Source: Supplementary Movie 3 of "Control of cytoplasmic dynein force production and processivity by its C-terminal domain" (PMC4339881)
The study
The authors compare purified rat dynein motor domains with and without a C-terminal element (the "CT-cap"), which is naturally absent from budding yeast dynein. They use optical tweezers, ATPase assays and microtubule-gliding assays.

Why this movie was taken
It is a comparison for the rat gliding assays. There are no cells: a yeast (S. cerevisiae) dynein construct, VY149, which naturally lacks the CT-cap, is on the coverslip surface, and fluorescent microtubules are added with 1 mM ATP. The experiment is described as otherwise identical to that with the rat motor, which was attached through anti-GST antibodies. The bright lines are rhodamine-labelled (TMR/TRITC) microtubules, imaged by TIRF microscopy; the motors are not visible. Single grayscale panel, scale bar 4 µm. The green strip at the top edge is not explained. Camera acquisition time was 1 s; playback is 7× real time. No clock is printed and the exact frame interval is not stated.

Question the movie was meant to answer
What do microtubules do on a surface carrying this yeast dynein under these assay conditions, and does their position change over time?

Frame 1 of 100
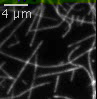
Surface-bound yeast dynein is holding a dense mat of microtubules against the glass. Each motor couples ATP hydrolysis in its AAA+ ring to a linker swing and to binding and release by its microtubule-binding stalk. Dynein steps toward the minus end, so motors fixed to a coverslip should push a microtubule along with its plus end leading. VY149 naturally lacks the CT-cap, the C-terminal element on the ring that the study tests in rat dynein. This assay therefore asks how a naturally capless motor drives microtubules with 1 mM ATP present. In other work, GST-dimerised yeast dynein is processive and slow, roughly 0.05–0.1 µm/s (PMC3762337, PMC4137274).

The microtubules here range from fragments of 1–3 µm to filaments of 10 µm or more. TIRF lights only a layer about 100–200 nm deep, so their sharp outlines place them close to the surface, probably held by motors. Brighter spots mark crossings, and several filaments converge into a bundle at one side. One microtubule hooks with a radius near 1–2 µm, far tighter than thermal bending should give such a stiff polymer, so it was probably bent by motor force or flow and then pinned. A single frame cannot show whether anything is gliding, and the polarity is unmarked.

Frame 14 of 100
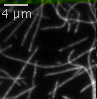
The yeast dynein is driving microtubules along the glass. The isolated filament right of the gap travels about 1.6 µm along its axis with both ends shifting together, so it is gliding rather than depolymerising. Others advance about 1–2 µm in different directions, which argues against flow or stage drift and fits motors reading each filament's own polarity. The leading ends are probably plus ends. If frames are about 1 s apart, this is roughly 0.1 µm/s, the same order as, or slightly above, the 0.05–0.09 µm/s reported for yeast dynein elsewhere (PMC3762337, PMC4137274).

The hooked microtubule's free tail shortens while its bend stays in place, so it is being drawn around the curve; my earlier suggestion that it was pinned looks wrong. Another microtubule glides out of the bundle. A short one swivels late, perhaps because few motors hold it near one end. The long filament that suddenly crosses nearby probably landed from solution, since gliding is too slow to deliver it.

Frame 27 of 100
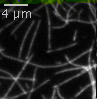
The yeast dynein keeps microtubules gliding, and each filament still follows its own direction. Of the neighbouring, roughly parallel filaments, two advance about 1.5–2 µm and bring their trailing ends into view, while the next one withdraws the opposite way. Neither flow nor drift could do that; opposite lattice polarity probably does. Most visible ends shift 1.5–2.5 µm, or 0.1–0.2 µm/s if frames are about 1 s apart.

The surface also captures a new microtubule. It first appears as a faint line almost 8 µm long, then sharpens from one end to the other, probably as successive motors pull it down into the TIRF layer. Gliding is too slow to explain that arrival.

The upper hooked microtubule continues to thread around its bend. Beside the bundle, another hook's short tail swings over and straightens, probably releasing stored bending energy as motors let go of its end. The long arc keeps its shape while its exposed end retreats, consistent with sliding along its own track.

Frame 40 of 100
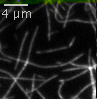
Yeast dynein still drives steady, polarity-directed gliding. The left of the two parallel microtubules moves both its ends about 2 µm, crossing over the long arc without being deflected, and the isolated filament moves about 1.7 µm with its length unchanged. That is about 0.13–0.16 µm/s if frames are 1 s apart. The right-hand parallel neighbour covers only about 1 µm, perhaps because of drag or uneven motor engagement. Meanwhile, a tiny fragment beside the long arc stays put, probably stuck to glass or held by inactive motors; it makes stage drift an even less likely cause of the motion.

The bends show how motors hold filaments. The upper hooked microtubule threads round its curve, then its tail suddenly springs straight and is drawn backward along the straightened path. Near the bundle, another short tail drops toward the arc within about two frames, much faster than gliding. Both probably reflect the last few motors near a trailing end letting go, so the stiff lattice releases stored bending energy.

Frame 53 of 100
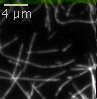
Yeast dynein keeps gliding going at an even pace. The left parallel microtubule advances about 2.2 µm, the horizontal filament that crosses the bottom of the arc's basin about 2.3 µm, and the arc's exposed end about 1.8 µm along its unchanged curve. Most others cover 1.3–1.7 µm, or about 0.1–0.18 µm/s overall if frames are 1 s apart. The right parallel neighbour again lags at about 1.3 µm and now has a kink below the arc. Its front may be resisted while motors push from behind, although two filaments meeting end to end could look similar.

Beside the bundle, the hook's bright joint shifts about 1.4 µm toward the bundle while its curved tail straightens and its free end appears. A bend held by the surface should stay put, so one filament is probably towing another through an overlap. Elsewhere, a short fragment pivots against a retreating microtubule's tail, then is left behind, probably because few motors hold it. A new filament near the bundle appears within about two frames, probably by landing.

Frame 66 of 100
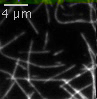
Yeast dynein continues to drive gliding without slowing. The isolated horizontal filament and the left upper filament each advance about 1.5 µm and the arc's exposed end about 1.8 µm, while the left parallel filament moves about 2.5 µm: roughly 0.11–0.19 µm/s if frames are 1 s apart. Beneath the upper gap, two side-by-side microtubules separate, one withdrawing as a short one slides out the opposite way; surface motors probably read opposite polarities. The left-behind fragment now creeps along its own axis, so it is driven too, and the short one's front catches up and overlaps it, making what looks like one bent filament.

The right parallel filament loses its kink: its lower segment withdraws, then within about two frames the remaining front swings straight. This now favours two filaments meeting end to end over a buckled one. The front was probably held by few motors before being recaptured.

Beside the bundle, the bright overlap and trailing tail both move about 1.6 µm along a now straight track, supporting towing. The basin filament's tip meets this track and bends near another filament's front, perhaps steered by contact. Above the bundle, a faint filament sharpens too fast for gliding, probably landing, then advances at normal speed.

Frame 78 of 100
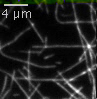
Yeast dynein is still both capturing new microtubules and transporting them at once, so the surface keeps free, active motors. A filament at least 10 µm long first shows as a faint stretch at one end. Within about two frames it is visible across the open gap, probably as successive motors pull it into the TIRF layer. It then glides end-first by about 1.1 µm over eight frames, so it reaches normal speed almost at once. A second long filament appears beside the bundle between neighbouring frames, far too fast for gliding.

Established microtubules advance mostly 1.3–1.9 µm, about 0.11–0.16 µm/s if frames are 1 s apart. The right parallel filament now keeps pace at 1.5–1.8 µm, suggesting its earlier lag was local resistance. The fragment beside the arc still does not move.

The bright overlap is towed about 1 µm further. Below the upper gap, the gliding fragment that the short filament had overlapped slides out ahead of it, and the fragment's front bends where it meets a withdrawing neighbour, perhaps steered by contact. The upper hook's wavy arm straightens within a few frames as the second newcomer lands across it, probably as some motors let go or the contact dislodges them.

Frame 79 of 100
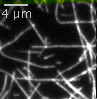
Yeast dynein continues to glide the microtubules, and this single-frame interval mostly catches one small increment: several clear ends, including the long arc's exposed end, shift about 0.1–0.3 µm in their established directions. The fragment beside the arc still stays put. Filaments and crossings, dim and bright alike, become about 1.6 times brighter at once across the field, so this is probably an exposure or display change, not sudden microtubule recruitment.

Two leading tips change shape faster than the usual gliding. Where the basin filament meets the track beside the bundle, a faint tip, nearly 1 µm long, now splays off the track. The uniform brightening does not account for it, so it is probably that filament's front springing straight where few motors hold it. This weakens my suggestion that contact steers the front along the track. Below the upper gap, the gliding fragment's bent front now lies straighter and extends across its neighbour, so that contact probably deflected it only briefly.

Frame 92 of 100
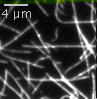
Yeast dynein keeps gliding microtubules at a steady pace while new ones land. The long arc's exposed end retreats about 1.8 µm along the same curve, the isolated horizontal filament advances 1.5 µm, and the right parallel filament shifts both ends by about 1.8–2 µm. That is about 0.12–0.15 µm/s if frames are 1 s apart, and both the fixed fragment and the opposing directions still exclude drift.

Beside the bundle, the splayed basin tip lengthens along its own line by about 1.6 µm while the towed overlap and tail move away. It is therefore that filament's gliding front, and it did not follow the track. The diagonal filament's tip likewise crosses the horizontal one and carries on straight. Below the upper gap, clear space opens between the slanting fragment and the short filament behind it, showing that they are two microtubules. The short one then swings abruptly down onto the long horizontal filament, probably as its last holding motors let go.

A curved fragment appears in the open gap and advances only about 0.6 µm, roughly half the usual pace, perhaps because few motors engage it. Late on, a stretch of at least 4 µm appears within two frames, in line with and probably overlapping an advancing front. It probably landed from solution, since gliding could not cover that distance.

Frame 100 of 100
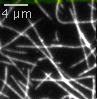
Yeast dynein glides microtubules to the end with no sign of slowing. Over eight frames most clear ends move 0.8–1.4 µm, or about 0.10–0.18 µm/s if frames are 1 s apart, while the fixed fragment beside the arc stays put. The stretch that recently appeared from solution now advances about 1.2 µm, while the diagonal filament's front keeps gliding the same way over its rear part at an unchanged pace. This supports the landing of a separate microtubule followed by motor-driven transport.

Near the basin, a short filament's front reaches a diagonal neighbour, then crosses it to form an X, so surface motors can carry microtubules past one another. Beside the bundle, a curved tail comes free of its neighbour and straightens within about two frames, probably as its last holding motors release. A short bright rod there vanishes between neighbouring frames; it detached or swung into the bundle. Late on, a faint filament about 7 µm long appears, probably landing.

Microtubule position therefore clearly changes on this capless motor, although this movie alone cannot credit the missing cap.

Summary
Yeast dynein fixed to the glass glides microtubules throughout the movie, from frame 1 to 100 (about 100 s if frames are 1 s apart). ATP-driven stepping toward the minus end should push each filament plus end first, although polarity is unmarked here. By frame 14, filaments were moving along their own axes in different directions, some with both ends shifting together. Most later travelled about 0.1–0.2 µm/s on that time base, with no sign of slowing. The long arc shows this well: from frame 66 to 100 its exposed end retreated nearly 5 µm along an almost unchanged curve.

The surface also kept capturing filaments. New ones appeared at about frames 14, 18, 51, 55, 69, 72, 92 and 99, too fast for gliding and probably from solution. Several then moved at normal speed. Bent tails sometimes straightened within about two frames, probably when their last holding motors let go.

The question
This movie answers the question clearly: microtubules glide on the yeast dynein surface, and their positions change continuously. Frames 1 to 27 already show filaments displaced in opposing directions, and frames 66, 79 and 100 follow the arc's steady withdrawal. The small fragment beside the arc stays put from frame 1 to 100, which argues against stage drift; opposing directions argue against flow, and paired movement of both ends argues against depolymerisation.

Absolute speed is only approximate because the frame interval is unstated. In the companion movie of rat dynein with its cap, microtubules move about 0.5–0.6 µm per frame, which at its stated 0.46 µm/s puts frames about 1.2 s apart; a similar interval here would give about 0.1–0.15 µm/s. That is faster than one published yeast gliding value, 0.047 µm/s (PMC3762337). The movie has no ATP-free control or polarity marker. It also cannot show that lacking the CT-cap causes the motion, because yeast and rat dynein differ in other ways. In the companion movies the capped rat motor glides microtubules while the rat motor without its cap holds them still, so lacking the cap goes with gliding in yeast dynein but not in the rat motor.

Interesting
1. One microtubule seems to tow another through a bright overlap beside the bundle (frames 53–92). Free motors, aggregates or sticking between lattices could link them; in other work a GST-dimerised yeast dynein crosslinks and slides microtubules with its two motor domains (PMC3762337). I am moderately sure of the towing, not of its cause. Two-colour microtubules with labelled dynein, with and without a wash to remove unbound motor, would test it.

2. Trailing tails spring straight much faster than gliding (near frames 17, 30, 33 and 93). This could report the release of stored bending energy when few motors hold an end. I am confident of the fast straightening, less so of the mechanism. Varying motor density and imaging faster should change how often it occurs, and labelled motors could show the release.

3. Microtubules usually cross one another without turning (frames 40, 92 and 100), while a short fragment's front was briefly deflected near frame 78. Motor holding near the leading tip may decide the outcome. I am fairly sure of the crossings, unsure of the cause. Scoring crossing outcomes against angle and motor density, with polarity-marked filaments, would test it.

